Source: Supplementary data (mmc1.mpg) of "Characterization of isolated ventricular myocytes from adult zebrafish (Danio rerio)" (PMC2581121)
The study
The authors separate single heart muscle cells from the ventricles of adult zebrafish with enzymes (collagenase and trypsin), then examine their shape, their response to electrical stimulation and their electrical properties by patch clamp.

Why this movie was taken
It is part of testing whether the freshly isolated cells are viable. Cells lie in a chamber on an inverted microscope, perfused with physiological saline containing 2 mM calcium, at room temperature (20–23 °C). External platinum electrodes deliver field stimulation; the methods give 0.6 Hz. The view is a single greyscale transmitted-light panel with no fluorescent marker; no mutant or drug treatment is mentioned. The cells are not labelled individually, and the paper does not say what each object in the field is. Cell length was measured from video images of this kind. The movie's own caption gives no details; it is matched to the only movie cited in the text. Frame interval, playback speed and scale are not stated, and no clock or scale bar is visible.

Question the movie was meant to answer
Do the isolated cells respond to electrical field stimulation, and if so, how?

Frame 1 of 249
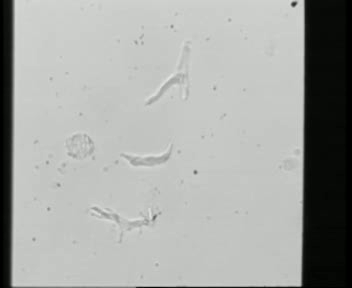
These are ventricular muscle cells freed from the adult zebrafish heart by enzymes that digest the matrix and contacts holding them together, so each must now respond without the intact ventricle around it. A working myocyte keeps a negative resting potential. A field pulse should depolarise its membrane to threshold, and the resulting action potential opens L-type calcium channels. Teleost myocytes are slender and lack T-tubules [PMC3163583], and in a zebrafish model calcium entering through L-type channels supplies more of the activator than release from the sarcoplasmic reticulum [PMC13327776]. Calcium binding to troponin lets myosin pull on actin, and the cell shortens; pumping and sodium–calcium exchange then relax it. The pulses test whether this whole chain survived isolation.

Several cells have kept the long, narrow form expected of intact myocytes: a curved spindle lies alone in the centre, and slender cells above it form a branched group, probably overlapping or incompletely separated. The ragged group below may be partly digested or damaged. The round, granular body is possibly a myocyte that lost calcium control and hypercontracted, though it could be another cell type. One frame cannot show whether the elongated cells are at rest or partway through a contraction, nor whether they are excitable.

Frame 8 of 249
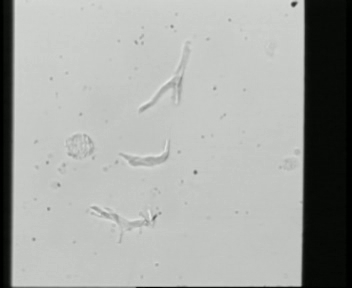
The myocytes are probably relaxing from a contraction already under way when the movie began. The branched group is still held short for the first three or four frames, then lengthens quickly by about an eighth: its upper end stays put while the junction and both lower limbs move away from it, and the short limb swings toward the long one. The central spindle is already partly relaxed; its upturned end rises and extends while the opposite end moves only a little, adding about 7% to its length. The ragged group's upright tip only settles slightly, as in the tail of a relaxation. Nearby particles and the round body hold still, so stage drift cannot explain this; a passive swing in the flow is less likely but not excluded, because the limbs also change angle.

Underneath, calcium is presumably being extruded by sodium–calcium exchange and partly pumped into the sarcoplasmic reticulum, so troponin switches off and cross-bridges detach. With no blood filling a ventricle to stretch them, isolated cells must re-lengthen by their own elastic recoil, probably largely from titin.

The round body shows no clear response, and a stimulus-locked beat remains to be shown.

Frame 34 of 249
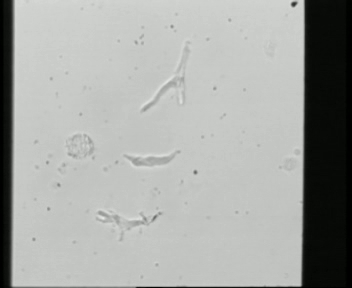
The myocytes finish relaxing, rest, then contract together. The separate spindle, the branched group and the ragged group hold almost still until frame 28, and all three begin to move within about one frame of each other, at frames 29–30. Such simultaneous onset in cells with no visible contact suggests a shared trigger, most likely a field pulse depolarising each membrane and admitting calcium, though no stimulus marker confirms it.

The central myocyte unfolds its upturned arm as it shortens: its length along the body falls by roughly a seventh as seen in projection, yet its ends move slightly farther apart, by about a twentieth. Cross-bridge tension probably stiffens and straightens this loosely held cell, so end-to-end distance would miss its shortening. The branched group's side limb swings outward at once, while its long lower limb draws in more slowly.

The ragged group pulls its frayed end and lower process inward within two or three frames, so some of its cells still contract despite their damaged look. The round body remains unresponsive, and nearby particles stay put, arguing against drift or bulk flow.

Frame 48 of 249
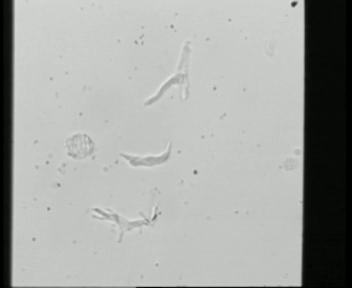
The myocytes leave their shared contraction at different times. The central cell holds its straightened, shortened form until about frame 39, then relaxes: its slender arm bends up again while the opposite end pushes outward, lengthening the body along its curve by roughly a tenth in projection. That it lengthens as its ends draw together supports straightening as part of contraction. The arm probably returns to a preferred curve as cross-bridges detach.

The ragged group follows, its frayed end and lower process extending and its opposite tip swinging up. The branched group instead keeps shortening, drawing its junction and both lower limbs toward the nearly fixed upper end until about frames 41–46, then holds there with no clear relaxation.

A common trigger could start all three, but each cell's action potential length and calcium removal probably set when it lets go; attachment and compliance between joined cells could also delay the branched group. The round body stays unresponsive.

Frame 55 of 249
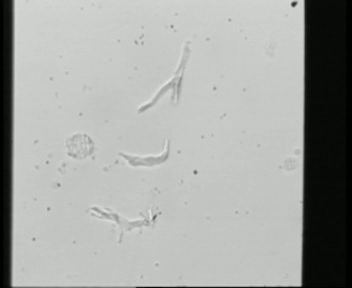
The branched group now relaxes, so its long hold was a prolonged contraction rather than a calcium-overload contracture. It is nearly still through frame 48, begins to give way around frames 49–50 and lengthens fast by frame 52. The junction and the long lower limb move away from the fixed upper end, adding roughly an eighth to the projected length. Falling calcium is presumably releasing cross-bridges here too, some eight or nine frames later than in the central cell, so stored elastic strain can push the sarcomeres back out.

Once it lets go, it relaxes about twice as steeply as the central cell, for the size of its excursion. Late but brisk relaxation suggests that its activation lasts longer, perhaps through a longer action potential, more than that calcium leaves slowly; release of strain between joined cells could also make it abrupt. The short hanging limb swings back toward the long one until it lies against a speck that has not moved.

The central myocyte is still lengthening, by about a twentieth over these frames as its arm rises, and the ragged group also continues to extend, so all three approach rest at nearly the same time. The round body remains unresponsive.

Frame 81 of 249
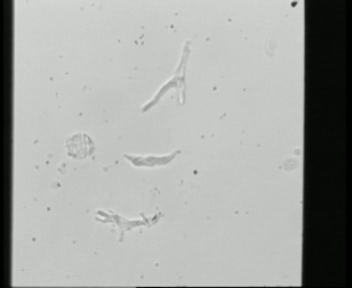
The myocytes finish relaxing, rest, and then fire a second shared contraction, which strengthens the case for external pacing. The branched group lengthens slightly until about frame 64, and all three contracting groups are then nearly still through frame 74, with no visible spontaneous twitch or travelling ripple to suggest calcium overload. All three start moving at frames 76–77, 47 frames after the previous onset. At an ordinary video rate of 25–30 frames per second, 0.6 Hz pulses would come every 42–50 frames, though the true rate is unstated.

The central cell again swings its arm down and draws its opposite end inward, and by frame 81 it has made nearly all of its shortening, roughly an eighth of its length along the curve. The ragged group snaps in its frayed end within about two frames, along with its lower process. The branched group's short limb swings away from the stationary speck almost at once, but its long limb has covered only about a third of its travel, so force either builds more slowly in these cells or is transmitted slowly through their joints. The round body remains unresponsive.

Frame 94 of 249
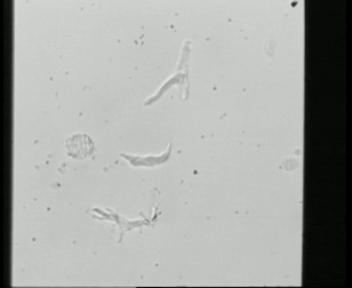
The myocytes repeat the staggered release of the previous beat, so the order in which they let go looks like a property of each cell or group. The central cell stays short until about frame 87, some 47 frames after it released last time. Its slender arm then curls up and withdraws from a stationary particle it had reached, while its opposite end pushes outward. The body has regained about 7% of its length along the curve by frame 94, roughly half of what it lost, even as its ends draw together. The ragged group lets go at nearly the same time, its frayed end and lower process extending and its opposite tip swinging up.

The branched group meanwhile draws its junction and limbs toward the fixed upper end until about frames 90–92, then holds. This second hold makes a chance delay less likely. Its cells probably have a longer action potential or otherwise longer calcium activation, though mechanical coupling between them could also contribute. The round body still does not respond.

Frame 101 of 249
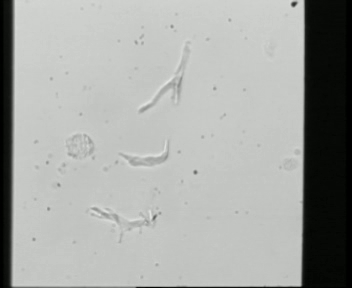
The branched group now releases its second long hold, some eight frames after the central cell began, much as in the previous beat. It barely moves through frame 95, begins to yield around frames 96–97, and lengthens faster by frames 98–101. The junction and long limb travel away from the fixed upper end, adding roughly an eighth to the projected length in about five frames. Because the lag repeats, chance is unlikely. Because the relaxation is again about twice as steep as the central cell's, slow calcium removal is not the simplest cause; longer activation that ends sharply fits better, though mechanical joining could still contribute.

The short limb swings back toward the long one and comes to rest against the same speck, so this movement is reversible and tied to the contraction cycle. Elastic recoil probably returns the loosely joined cells to a preferred arrangement.

The central myocyte is still regaining length as its arm turns more upright, and the ragged group is still extending its frayed end, so both relax gradually and reach near-rest at about the time the branched group does. The round body stays unresponsive.

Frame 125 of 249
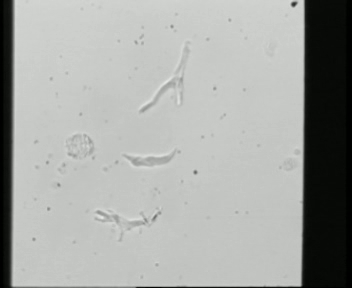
The myocytes rest fully and then fire a third shared contraction, so the beat now looks regular as well as synchronous. All three contracting groups hold nearly still from about frame 110 to 121, and they begin to move at frames 122–123. The two intervals between the three onsets are 47 and 46 frames, which fits an external pacer better than independent spontaneous firing, though no pulse is marked.

Shortening is fast: within about three frames of onset, the central cell has unfolded its arm, drawn its opposite end inward and lost roughly an eighth of its length along the curve. Calcium entry and cross-bridge recruitment must therefore be well advanced. The ragged group pulls in its frayed end faster still, while its opposite tip splays.

In the branched group, the short limb swings away from the stationary speck, but the long limb has covered only about a fifth of its travel. Its cells probably build force more slowly as well as release later. The round body stays unresponsive.

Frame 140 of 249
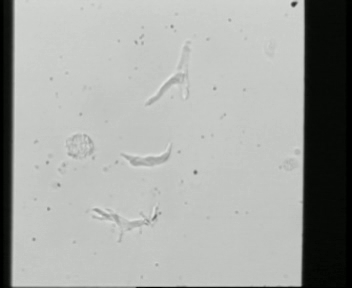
The myocytes go through the top of their third contraction, then separate in the same order as before. The central cell has nearly finished shortening at the start, with its arm reaching the stationary particle around frames 128–133. From about frame 134 the arm curls up while the opposite end pushes outward, lengthening the body along its curve by about 7%, roughly half of what it lost. The release comes 46–47 frames after the last one, as a fixed pacing interval predicts. The ragged group relaxes alongside it, its frayed end extending and its opposite tip swinging upright.

The branched group continues shortening after the central cell has levelled off. Its long limb retracts toward the fixed upper end until about frames 135–137, losing roughly another tenth, then holds. Its short limb moves farther aside. This supports slower development of shortening as well as later release, so its activation is probably prolonged overall, though compliance between joined cells could also slow it. The round body remains unresponsive.

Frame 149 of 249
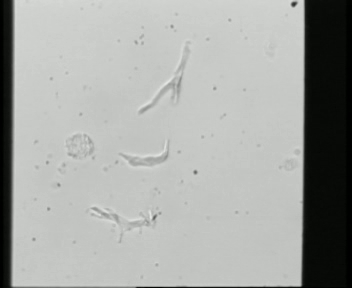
The branched group lets go of its third contraction, again several frames after the central cell. It begins to yield around frames 141–143 and lengthens faster from about frame 144, some 46 frames after its previous release. Its junction and long limb move away from the fixed upper end, adding roughly a seventh to the projected length. The segment above the junction also narrows, as expected if a muscle cell keeps its volume while lengthening, though rotation could contribute. The short limb swings back to the stationary speck.

With three similar cycles, this group probably has a consistently longer activation that ends abruptly. In tissue models, strong gap-junction coupling evens out differences in action potential length but does not fully equalise calcium transients or contraction [PMC12259345]; separated cells can express their own timing in all of these.

The central myocyte regains several more per cent of its length as its arm rises, and the ragged group extends further as its opposite tip shifts, so all three are near rest together by the end. The round body remains unresponsive.

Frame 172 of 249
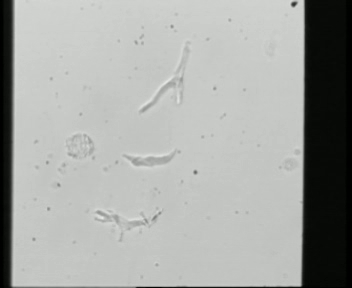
The myocytes rest without a visible spontaneous twitch until about frame 168, and all three contracting groups begin moving at frame 169, in a fourth shared contraction. The three intervals between onsets now average 46–47 frames. Such regularity, with quiet rests, supports a field pulse triggering each beat, and the resting cells probably clear enough calcium to recover excitability before the next one.

By frame 172 the central cell has already straightened its arm almost to the stationary particle, drawn in its opposite end and lost roughly a tenth of its length along the curve. The ragged group pulls its frayed end inward as its opposite tip swings outward. The branched group again lags: its short limb has swung away from the speck beside it, but its long limb has barely retracted. That the short limb leaves promptly while the long limb waits suggests that the group's cells do not all shorten alike, or that one limb is simply freer to swing. The round body remains unresponsive.

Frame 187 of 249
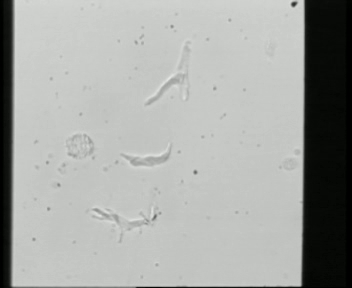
The myocytes complete their fourth contraction and begin the same staggered release. The central cell gains only a little more shortening and holds its arm against the stationary particle through about frame 179. It starts to yield near frames 180–182, some 46 frames after its last release. Its arm then curls up as the opposite end pushes outward, lengthening the body along its curve by about 8%. The ragged group relaxes with it, its opposite tip turning upright by frame 185 and its frayed end extending.

The branched group is still contracted: its junction and long limb draw toward the fixed upper end until about frames 182–185, losing roughly an eighth of their length. The segment above the junction broadens, the converse of its earlier narrowing and consistent with constant cell volume.

Similar excursions with no obvious rundown suggest that calcium removal roughly balances entry each beat. The round body remains unresponsive.

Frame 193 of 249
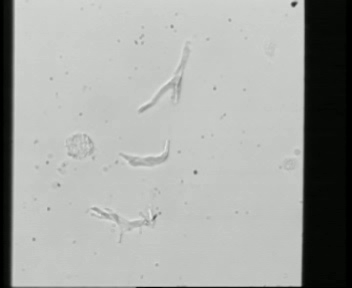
The branched group releases its fourth contraction, again after the central cell, so its longer activation persists with no sign of calcium-overload contracture. It yields slightly around frames 187–189 and lengthens faster by frames 190–193, about 46 frames after its previous fast release. Its junction and long limb move away from the fixed upper end, adding roughly an eighth to the projected length, and the segment above the junction narrows again. The slow-then-fast course probably reflects cooperative loss of cross-bridges: as calcium falls and some detach, the thin filament switches off more readily, leaving recoil less opposed. This would also help explain why the group, though late, relaxes more steeply than the central cell.

The short limb swings back until its edge meets the stationary speck. It looks like one narrow limb with two dark edges, which probably rotates as it swings.

The central myocyte and the ragged group are still extending, the central cell by about 5% as its arm rises. The round body remains unresponsive.

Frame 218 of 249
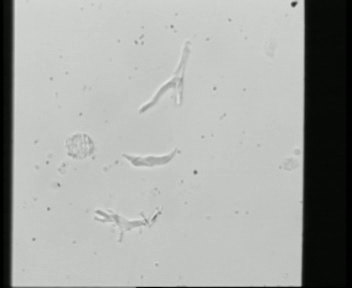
The myocytes rest and then fire a fifth shared contraction, so each responding group has now followed every visible beat without a miss. All three are nearly still from about frame 197 to 214 and moving by frame 218, and the four intervals between onsets average 46–48 frames. The central cell returns to the same curled resting shape each time, suggesting that calcium falls far enough for full relaxation and that sodium and calcium channels recover between beats.

By frame 218 the central cell has again straightened its arm to the particle, drawn in its opposite end and lost roughly a tenth of its curved length. The ragged group pulls its frayed end inward as its opposite tip swings outward. The branched group's long limb has barely retracted, repeating its lag, while its short limb swings clear of the speck.

Because each contraction outlasts its onset and ends on a group-specific schedule, an active cellular response is likelier than passive displacement by the field. The round body remains unresponsive.

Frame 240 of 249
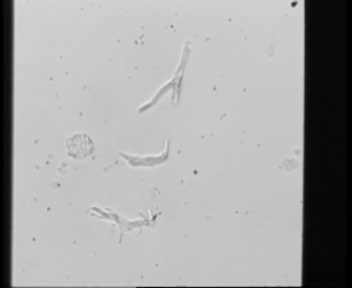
The myocytes complete their fifth fully recorded contraction and let go in the same order, so calcium handling looks stable from beat to beat. The central cell stays short with its arm at the stationary particle through frame 225. By frame 229 the arm is pulling away, about 47 frames after its last release, and it then curls upright as the opposite end pushes outward. The ragged group follows, its opposite tip turning up by frame 233 and its frayed end extending.

The branched group keeps retracting its long limb until about frames 229–233, yields slightly by 236, then lengthens quickly by 240 as its short limb swings back to the speck. Its lag persists without alternating strong and weak beats, which incomplete calcium recovery can cause in heart muscle. Its longer activation is therefore probably a steady property of those cells or their joining, though the movie cannot separate these. The round body still does not contract, so viability is not shared by everything in the dish.

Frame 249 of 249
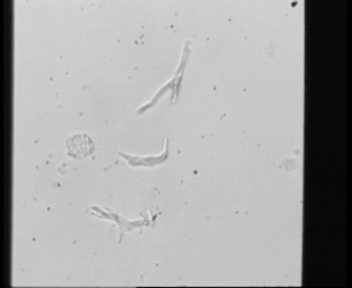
The myocytes end the movie in the slow tail of their fifth recorded relaxation. The branched group's fast lengthening is largely over: its junction and long limb creep a little farther from the fixed upper end, mostly by about frames 245–246, and the short limb settles against the stationary speck. With few cross-bridges probably left and the elastic strain nearly spent, recoil slows. The central cell only raises its arm slightly, and the ragged group is almost still. The next contraction would be due roughly a dozen frames later, so this quiet end is no sign of failed pacing.

Overall, the separated cells answer the movie's question with regular, synchronous contractions and full relaxation, most likely one per field pulse. The central cell and ragged group consistently begin to release before the branched group, which then relaxes more steeply and nears rest at about the same time. A shared trigger therefore does not impose a shared time course. Longer activation in the branched group fits this better than slow calcium removal, but the movie cannot separate action potential length from mechanical joining. The round body never contracted.

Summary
Enzymatically separated zebrafish ventricular myocytes contract and fully relax as independent units. Presumably each pulse depolarises the membrane, calcium enters and myosin shortens the cell; calcium removal then lets elastic recoil re-lengthen it. Voltage and calcium were not recorded.

The movie opens with the branched group at the end of a contraction and the central myocyte already relaxing (frames 1–8). The central myocyte, the branched group and the ragged group then rest and contract together five times, with movement first evident at about frames 29, 76, 122, 169 and 215, within a frame or so of each other. The central cell shortens by roughly a seventh along its projected curve, straightening its arm, and begins releasing near frames 40, 87, 134, 181 and 227. The ragged group snaps in its frayed end within about two frames and relaxes at about the same time as the central cell. The branched group's long limb shortens more slowly and yields later, near frames 49, 96, 142, 188 and 235. Excursions are nearly equal from beat to beat, with no rundown, missed beats, strong–weak alternation or visible spontaneous twitches, and the movie ends in late relaxation (frame 249). The round body never contracts.

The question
The movie answers this partly. It clearly shows that isolated cells can contract repeatedly and relax: compare the central cell curled at frame 55, straightened at 125 and curled again at 249, and the branched group contracted at frames 1 and 187 but extended at 55 and 249. Synchronous onsets in separated cells, every 46–47 frames, point to one contraction of constant size per field pulse. At about 28 frames per second this would match 0.6 Hz. However, no pulse marker, frame rate or unstimulated period proves the link. Three cells or groups responded; the round body and a fainter rounded body at the edge of the field did not. These are too few to estimate the viable fraction.

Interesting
First, the branched group begins to relax about 7–9 frames after the central cell in every beat, but then relaxes about twice as steeply, so both near rest together. I am confident of this timing. Late but brisk relaxation fits a longer activation, such as a longer action potential, better than slow calcium removal; mechanical joining could also produce it. In tissue models, gap junctions even out action potential length but not fully calcium transients or contraction [PMC12259345]. Simultaneous voltage and calcium imaging in single cells and joined groups, at known frame rate, would separate these.

Second, the central myocyte's ends move slightly apart, by about a twentieth, as it shortens by roughly a seventh, because contraction straightens it. Uneven sarcomere shortening or attachment could cause the bend. I am fairly confident of the geometry, though out-of-plane bending could contribute. Sarcomere imaging and three-dimensional tracking would test it. End-to-end length would miss this cell's shortening altogether.

Third, the ragged group contracts on every beat, and its frayed end moves fastest of all, while the round granular body never does, so a damaged outline may predict viability poorly. The round body could be a hypercontracted myocyte or another cell type; its identity is a guess. Staining for sarcomeres and membrane integrity, with calcium imaging during pacing, would decide.

